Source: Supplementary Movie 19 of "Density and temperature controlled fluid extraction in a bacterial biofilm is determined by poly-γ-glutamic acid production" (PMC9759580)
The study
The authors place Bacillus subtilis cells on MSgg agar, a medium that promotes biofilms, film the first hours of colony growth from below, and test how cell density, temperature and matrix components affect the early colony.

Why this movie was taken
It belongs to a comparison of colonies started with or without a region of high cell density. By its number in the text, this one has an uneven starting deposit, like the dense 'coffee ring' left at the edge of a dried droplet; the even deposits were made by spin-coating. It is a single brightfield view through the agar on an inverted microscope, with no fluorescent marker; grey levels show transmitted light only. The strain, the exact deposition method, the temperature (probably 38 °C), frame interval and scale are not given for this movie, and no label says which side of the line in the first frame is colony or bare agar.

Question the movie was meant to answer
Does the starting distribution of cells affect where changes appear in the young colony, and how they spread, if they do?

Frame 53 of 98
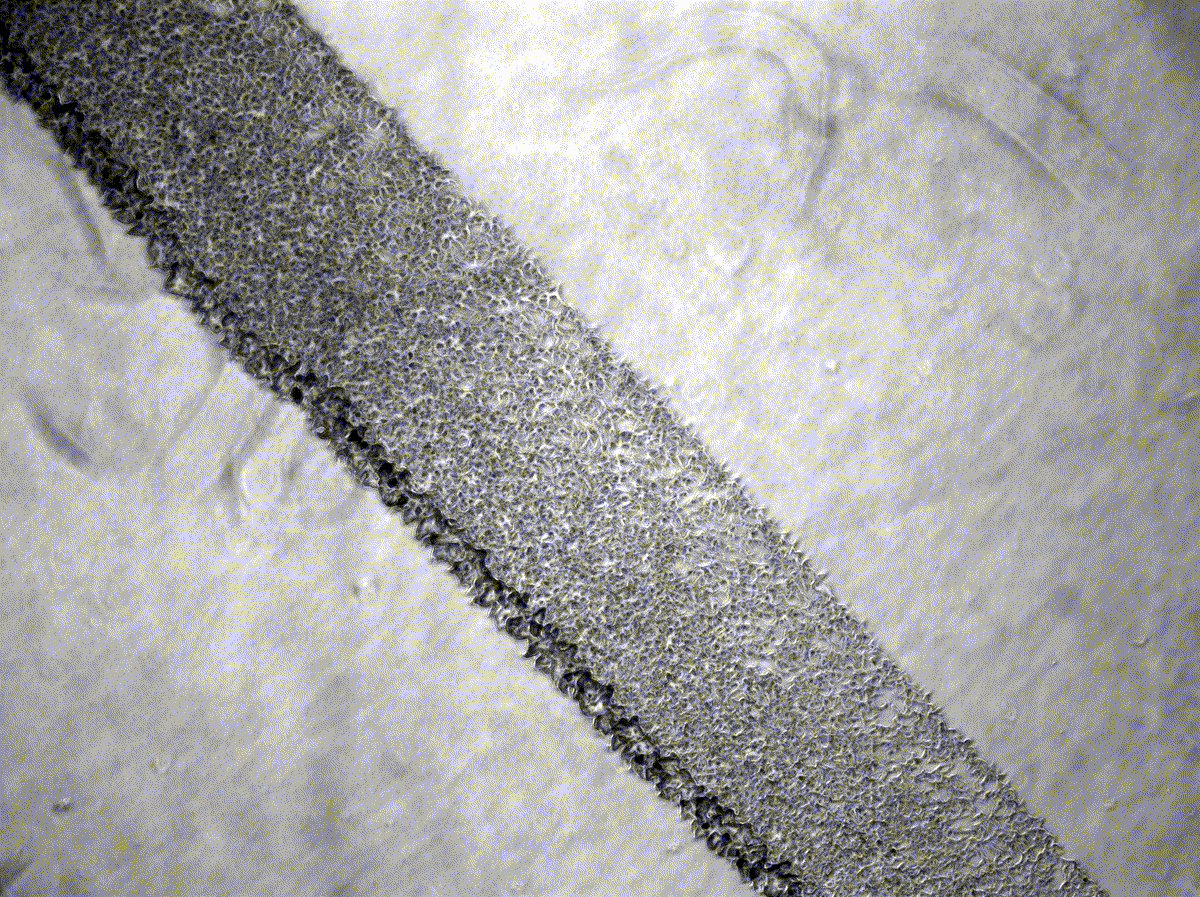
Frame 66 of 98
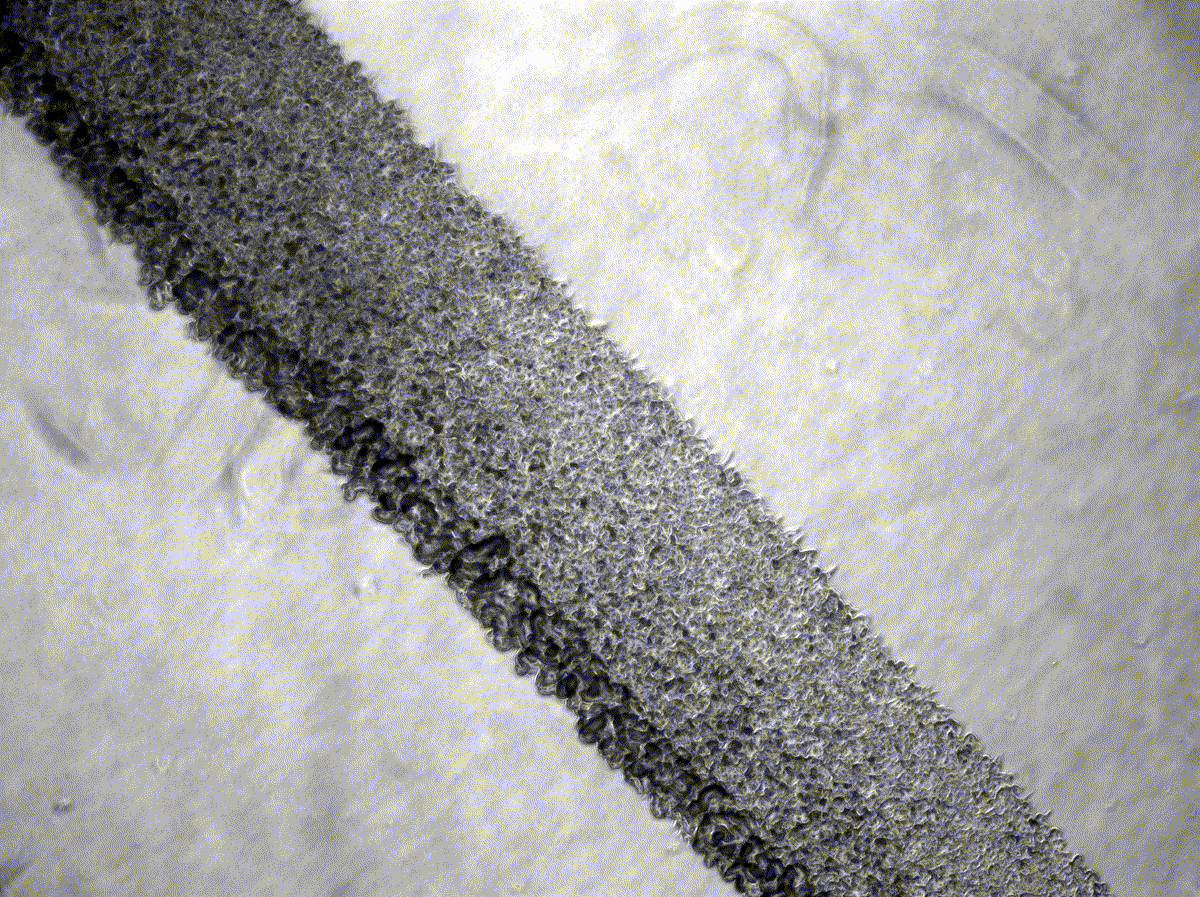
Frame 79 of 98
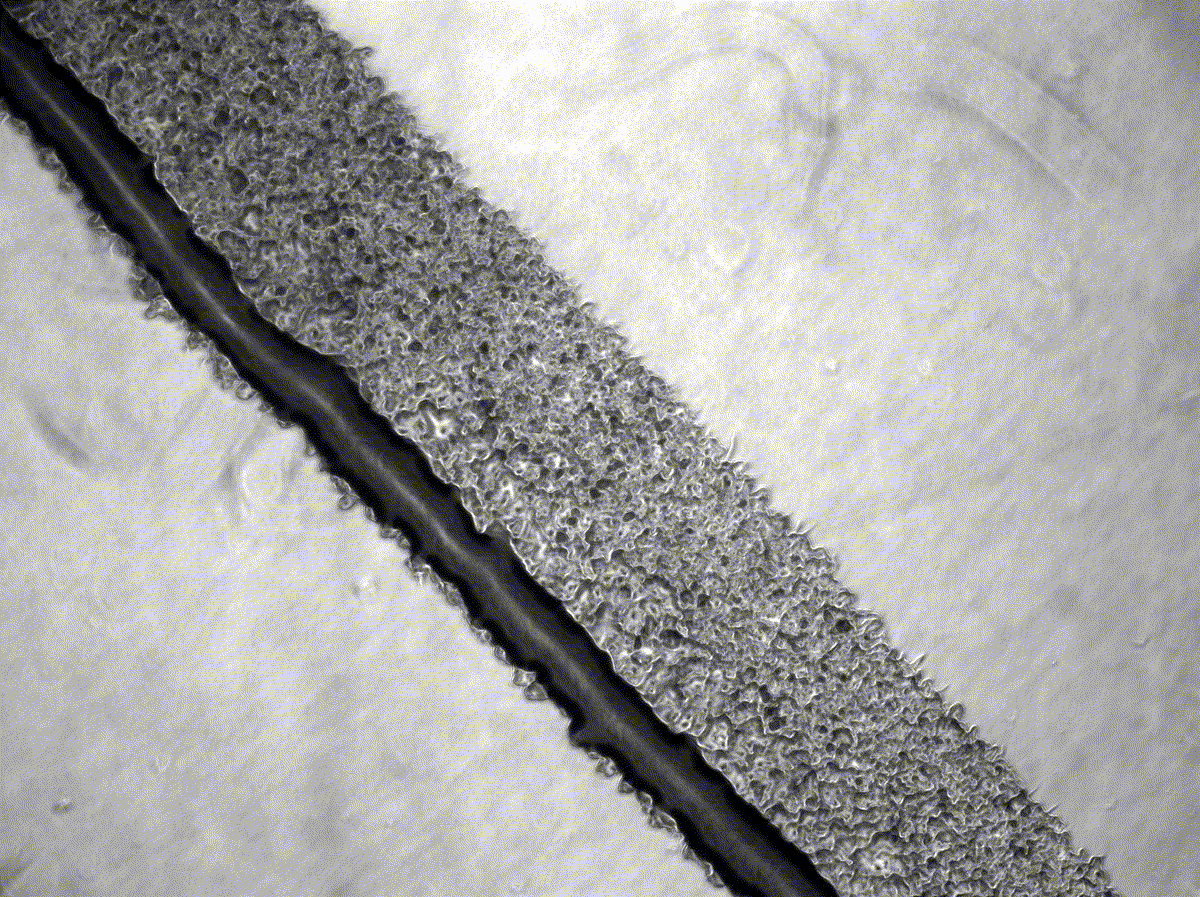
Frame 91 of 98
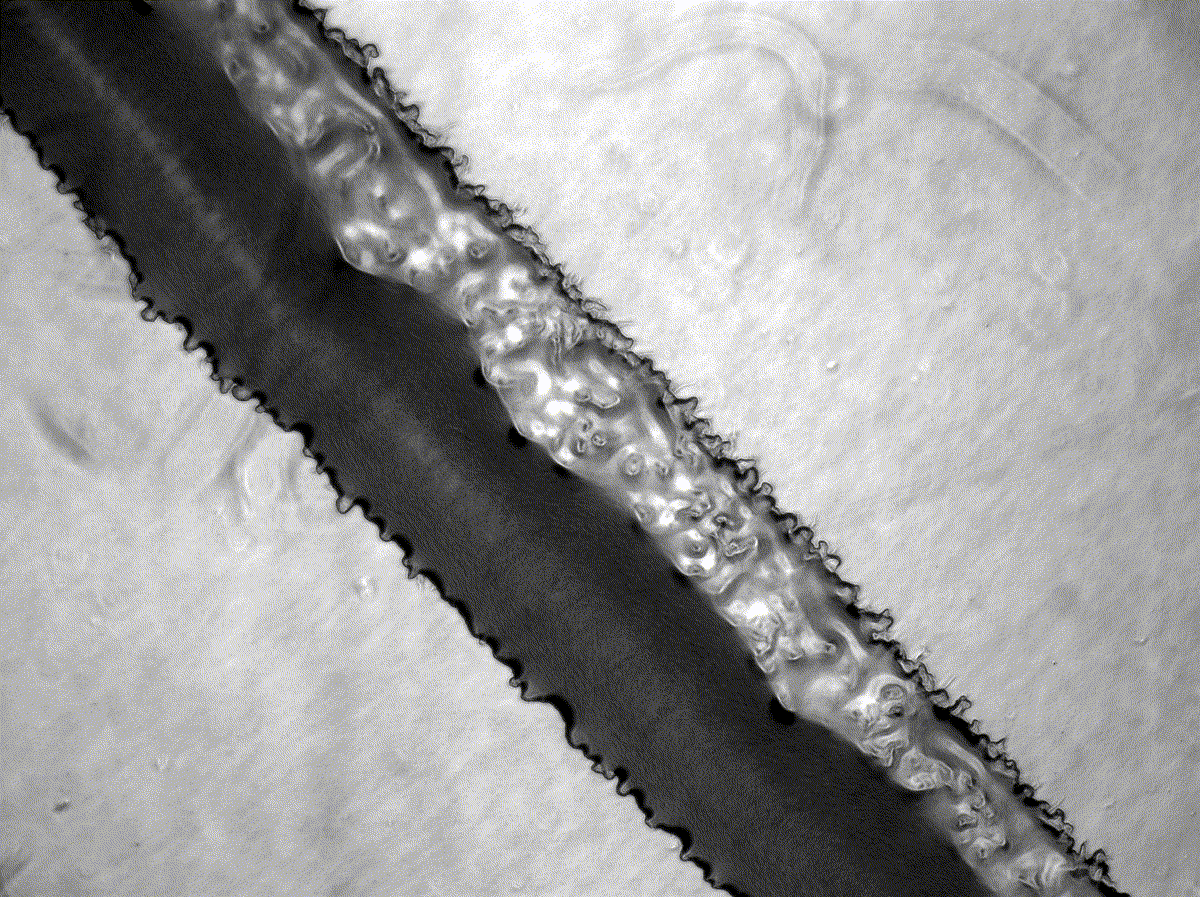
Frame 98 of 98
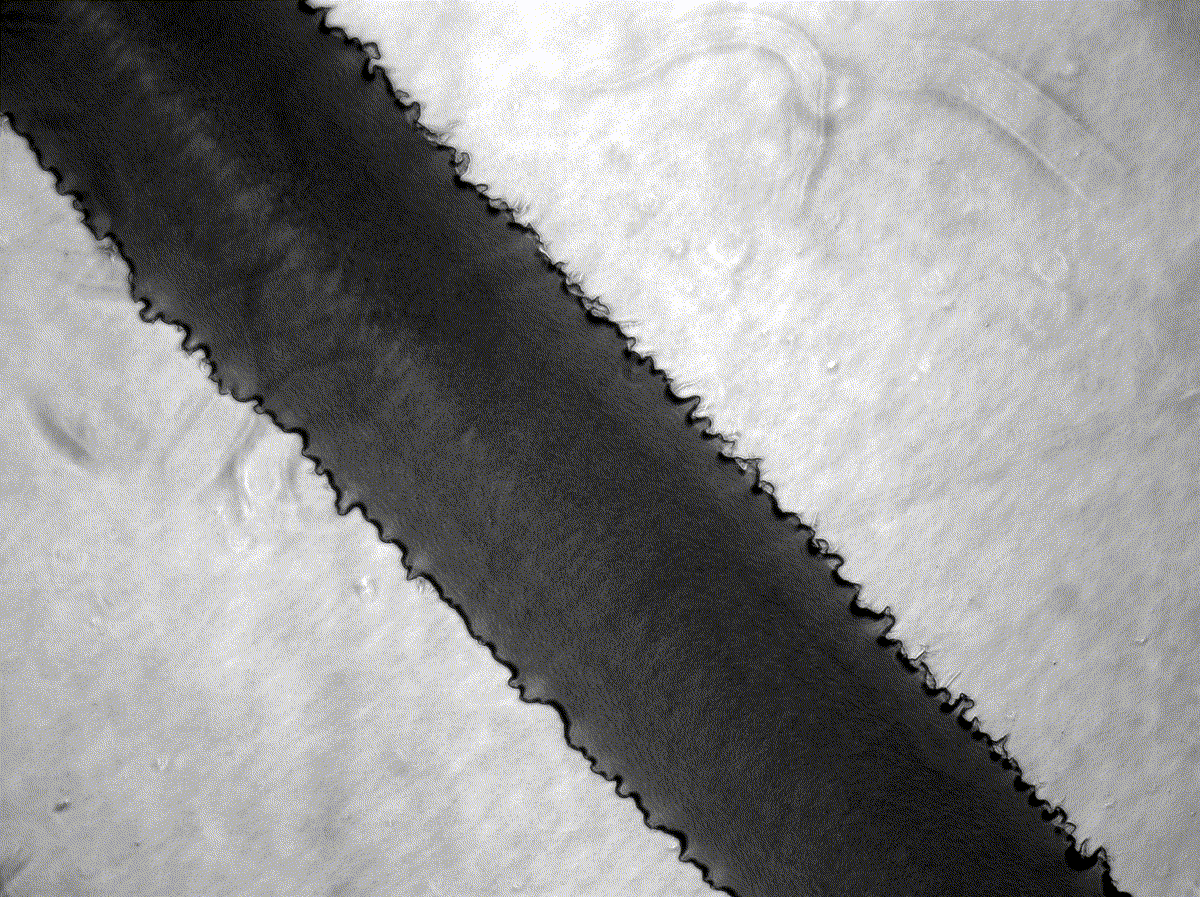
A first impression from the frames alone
The wet transition starts along the densely seeded rim and crosses the stripe as a sharp front. Seen: one smooth dark ridge exists along the rim at frame 75. Its inner edge is sharp by 78-81 and moves through granular, already colonised ground until the whole stripe is smooth at 98. The far edge also borders bare agar but forms no early ridge. Established: on MSgg agar, crowding alters growth, matrix production, osmolyte and surfactant levels. Inference: starting density sets where the change begins, and the converted zone then helps convert its neighbours through fluid, surfactant or cells. The alternative is a phase wave, in which sparser cells simply reach the same threshold later with no coupling.

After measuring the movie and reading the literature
Wet front starts at the dense colony rim
In a young Bacillus subtilis stripe the change from grainy to smooth, dark (reportedly fluid) material begins at the densely seeded rim and crosses to the sparse side as a sharp front, which is what the authors already state.

The first reader saw correctly, but the finding is the authors' own. In this one stripe a smooth dark ridge appears along the seeded rim at frames 73-76, and its inner edge then crosses the granular ground: 83 px from the dense-side edge at frame 78, 125 at 85, 173 at 89, 211 at 93. A separate conversion map gives the same order; the last 90 px then convert within two or three frames. The field is stable apart from a jump between frames 83 and 84.

The experiment that would decide whether wet ground converts its neighbours, a gap across the front's path, was not done. My substitute, asking whether delays along the stripe follow local density or upstream timing, was inconclusive for both.

Rim-first change with an inward front holds in 4 of 4 uneven deposits: this movie, Movies 1 and 18, and Movie 10, a mutant. In the single even deposit available, Movie 21, no ridge leads; mid-stripe converts at about frames 84-90 and the outermost margins last. Bare-agar contact is therefore an unlikely trigger, on one control. The paper says the same: fluid always runs from high to low density in Movies 19 and 20 and enters everywhere at once in Movies 21 and 22. Its mutants point to poly-gamma-glutamic acid and not surfactin. The movie alone shows neither the molecule nor that the dark zone is liquid.

Two measurements bear on how the front crosses. Grains more than about 20 px ahead of the edge do not move with it, so long-range shoving is unlikely here; an earlier result to the contrary was contaminated by the edge itself. Seeping liquid or polymer remains possible, and the authors' beads do move inward. Second, ground far ahead coarsens across several depths at once while the front is distant, in 3 of 3 uneven deposits measured. Against a purely local clock, ground beside the front coarsens faster in Movies 19 and 18, and the boundary is sharp. Onset in Movie 19 also coincides with the frame jump, and Movie 18 is heavily saturated. The authors already report fluid invasion in small regions far from the ring, so only broad coarsening ahead of the front is unreported in what I read.

I conclude: a real, repeated, published directional front. Dense seeding setting the start is well supported; neighbour-to-neighbour conversion is untested.

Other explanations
1. Pure phase wave (sparser cells reach the threshold later, no coupling), about 25%. FOR: broad coarsening ahead of the front; conversion order follows the density proxy to u 210. AGAINST: sharp boundary; faster coarsening beside it; local early density does not significantly predict delay along the stripe (r 0.01-0.39, p 0.09-0.96). Upstream timing does not either (r 0.12-0.55, p 0.09-0.70), so the test decides nothing.
2. Pure propagation by shoving grains far ahead, under 10%. AGAINST: grains more than about 20 px ahead do not move with the front (this movie only). FOR: the authors' beads are displaced inward at about 2.5 um/min, though where those beads sit relative to the front was not checked. Thin liquid or diffusing polymer would escape my test.
3. Surfactin-driven spread, about 5%: plateau kept in srfAA and srfAA epsA-O.
4. Bare-agar edge effect, about 5%: the far edge here has no early ridge and the margins of Movie 21 convert last.
5. Focus or display artefact, under 3%: seen over some 20 frames and in other movies; only 83-84 is suspect.

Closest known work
PMC9759580 (source, opened): same movie, same claim, the even-deposit control, PGA genetics, and local fluid invasion far from the ring. Left over: only the measurement of grain coarsening ahead of the front.
PMC12934947 (preprint, opened by passages): PGA absorbs water and makes fluid regions, at the outer edge when EPS is present and throughout without EPS; no seeded-density front in the passages.
PMC13524836 (opened by passages): PGA hydrogel swelling ejects cells, modelled as a fluid invading a more viscous medium; microfluidic.
PMC6491038 (opened by passages): theory of osmotic water uptake in dense swarm and film regions; outward spreading.
PMC9486643 (opened by passages): early coffee-ring colonies of NCIB 3610, no inward fluid front in the passages.
PMC4613199 (abstract only): film flow in swarms.

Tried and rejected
A first tracking pass suggested material moving at front speed 40-60 px ahead; those windows contained the front, and windows placed wholly ahead removed the effect. Along-stripe prediction of delay from local density or upstream timing was inconclusive. The first Movie 18 annulus script failed in two of three sectors and was replaced by a refitted circle, whose front depth still drops at frame 135 because of the threshold. Movie 1 front depth jumps at frames 75-80 and 100-105 for the same reason. Movie 10 was judged by eye only. My first filing called Movie 23 uninformative; the Discussion cites it for fluid invasion away from the ring, and I did not measure it. Absolute speed is not given because scale and interval are unknown.

